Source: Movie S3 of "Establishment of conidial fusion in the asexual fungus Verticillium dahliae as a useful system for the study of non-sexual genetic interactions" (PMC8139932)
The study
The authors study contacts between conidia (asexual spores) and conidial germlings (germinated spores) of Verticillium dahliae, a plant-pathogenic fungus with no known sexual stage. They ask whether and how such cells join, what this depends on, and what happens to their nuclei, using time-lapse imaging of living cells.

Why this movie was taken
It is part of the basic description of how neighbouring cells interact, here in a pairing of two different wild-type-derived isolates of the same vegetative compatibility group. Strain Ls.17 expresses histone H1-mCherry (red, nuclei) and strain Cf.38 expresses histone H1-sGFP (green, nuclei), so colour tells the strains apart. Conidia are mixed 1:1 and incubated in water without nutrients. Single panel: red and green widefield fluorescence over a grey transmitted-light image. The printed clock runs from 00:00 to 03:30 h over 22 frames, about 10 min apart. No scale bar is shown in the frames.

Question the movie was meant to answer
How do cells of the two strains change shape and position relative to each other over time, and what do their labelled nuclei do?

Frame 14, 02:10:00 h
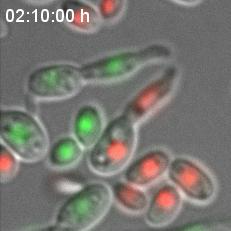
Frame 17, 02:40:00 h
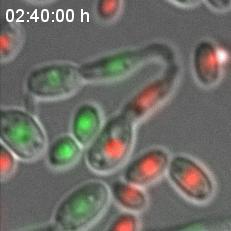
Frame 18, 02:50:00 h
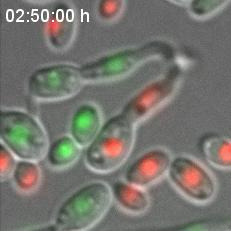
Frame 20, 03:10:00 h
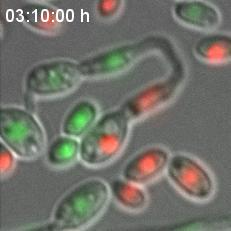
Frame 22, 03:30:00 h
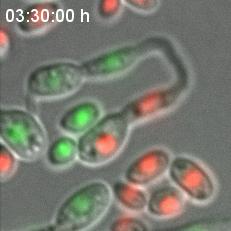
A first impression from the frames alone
The joined bridge keeps lengthening after tip contact, seemingly on the Cf.38 side or at the junction. Seen: the tips meet at 02:30. Over the next hour the bridge lengthens and bows outward, and the Ls.17 germling tilts away. The stretch between the Cf.38 hook and the lower bend straightens and lengthens clearly, while the short Ls.17 stub changes little. Inference: if the lower bend marks the original junction, new wall is added mainly by the Cf.38 tube or at the junction, so meeting the partner did not switch off its growth machinery. Fusion tips are usually expected to stop elongating once they adhere and fuse. Delayed fusion, a failed stop signal or wall insertion along the new bridge could each explain this. The junction is not marked, so the location is uncertain.

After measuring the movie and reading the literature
Fusing fungal spores keep growing after tips touch
In one filmed pair of fungal spores, the bridge kept lengthening by about a quarter after the two tube tips met and one partner swung aside, so touching did not stop growth at once in that pair.

The tests that would settle the cause are missing: there is no depth stack, no wall dye and no cytoplasmic marker in this pair. What follows rests on one pair (1 of 1 in this movie).

Fusing fungal tubes are expected to stop once their tips meet; in Neurospora the stop depends on the kinase MAK-1. Here tubes of Cf.38 and Ls.17 meet at frames 16-17, with a constriction between them until about frame 19. The bridge then lengthens from 129 to 159 px by frame 22, against a tracing error near 2 px, at no less than the pre-contact rate. The straight distance between the two nuclei rises from 45 to 55 px and the Ls.17 germling turns by 14 degrees. A small conidium touching it moves too, while the Cf.38 mother and unattached neighbours stay within 3 px. Edge sharpness along the bridge shows no trend from frame 17, so tilting into focus is unlikely, though not excluded. The outward bow suggests a strut under compression. Pushing by new wall is an inference.

The first reader placed the growth mainly on the Cf.38 side. That is not supported. The constriction lies 6.5-10.5 px from the lower bend used as the landmark, and both sides gain while it can be seen. Later, most gain is between the two bends, a stretch that contains the junction, so its owner is unknown.

Other movies do not establish a general rule. In S2 the fusing conidium moves away from the hypha, but nuclear distance is flat until the last frame, when a large conidium presses on the hypha. I count it as tentative. In S5 the distance between elbow and conidium stays constant before and after mixing, and S6 cells do not separate. Both were filmed after contact. S4 is ambiguous and S1 was not scored. Lengthening after contact is therefore not universal, and its frequency is unknown.

Fig. 3b shows this same pair with the longer bridge at 120' and 140', but the passages I read do not remark on it. Panel times do not match the printed clock, so rates are provisional. Supplementary files 2-4 hold only strains, oligos and plasmids.

The nearest published result is in Fusarium oxysporum, where germlings that touched were pushed apart as CATs grew between them. What is left as new is one measured V. dahliae case with tubes already joined tip to tip. A wall-dye pulse plus cytoplasmic GFP in one strain, over many pairs, would show where wall is added and whether growth outlasts merger.

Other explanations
1. Tilt into focus at constant true length (about 7%). For: single plane; frame 16 is slightly softer. Against: no sharpness trend in frames 17-22, and a 7-9 µm height would be needed.
2. Flow, drift or a collision turns Ls.17 and draws out the bridge (about 10%). For: free conidia drift past and one lies against Ls.17 at frame 19. Against: turning begins before frame 19 and continues over 4-5 frames; attached neighbours stay still; the bridge bows instead of tightening.
3. True contact only at frame 19, earlier gain being ordinary homing (about 25% for that part). For: gap at frame 16, debris at frame 18. Against: 18 px still accrues after frame 19.
4. Who adds the wall: Cf.38 only (about 30%), both sides or the junction (about 55%), Ls.17 only (about 15%). Untested after frame 19.
5. Delayed fusion or failed stop signal in this pair (about 30%). For: S5 and S6 do not lengthen. Against: constriction is lost about 30 min after contact, within the paper's usual 20-30 min to mixing.
6. Diffuse insertion along the whole bridge (about 15%). Against: flanks gain only about 3 px each.

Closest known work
Nearest: PMC5937734 (opened), Fusarium oxysporum. In three instances germlings that first touched were pushed apart as one or both CATs grew between them, and continuity was likely reached during the displacement. Same: CAT growth after contact pushes partners apart. Differs, and left as new: here grown tubes meet tip to tip, the bridge length is measured, and gain continues after the constriction is lost, in one V. dahliae pair.
PMC12561907 (passage opened), Neurospora: MAK-1 inhibition causes failure of growth arrest after cell contact, so arrest is the expectation. Differs: no inhibitor here, and no arrest in the first hour of this pair.
PMC6455062 (review, passages opened): MAK-1 at the fusion site; nothing on bridge lengthening in those passages.
PMC8385987 (same fungus, keywords only, no match).

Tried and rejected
Lower bend as junction marker: rejected, constriction is 6.5-10.5 px away. Red-minus-green haze as Ls.17 territory: only follows nuclear blur. Constriction after frame 19: not resolved, so no late split of growth. Weak-cost path: shortcuts across background. S2 as a firm repeat: withdrawn. Template matching moves the conidium (7,18) px against (1 to 3,6) for the hypha by frame 13, and hand-placed length rises 74 to 96 px, but nuclear distance changes only in that disturbed last frame. S2 phase correlation of the conidium box: showed only about 4 px separation; a bright neighbour dominates that box. S4 right conidium shift: mostly its nucleus moving inside a nearly still cell.

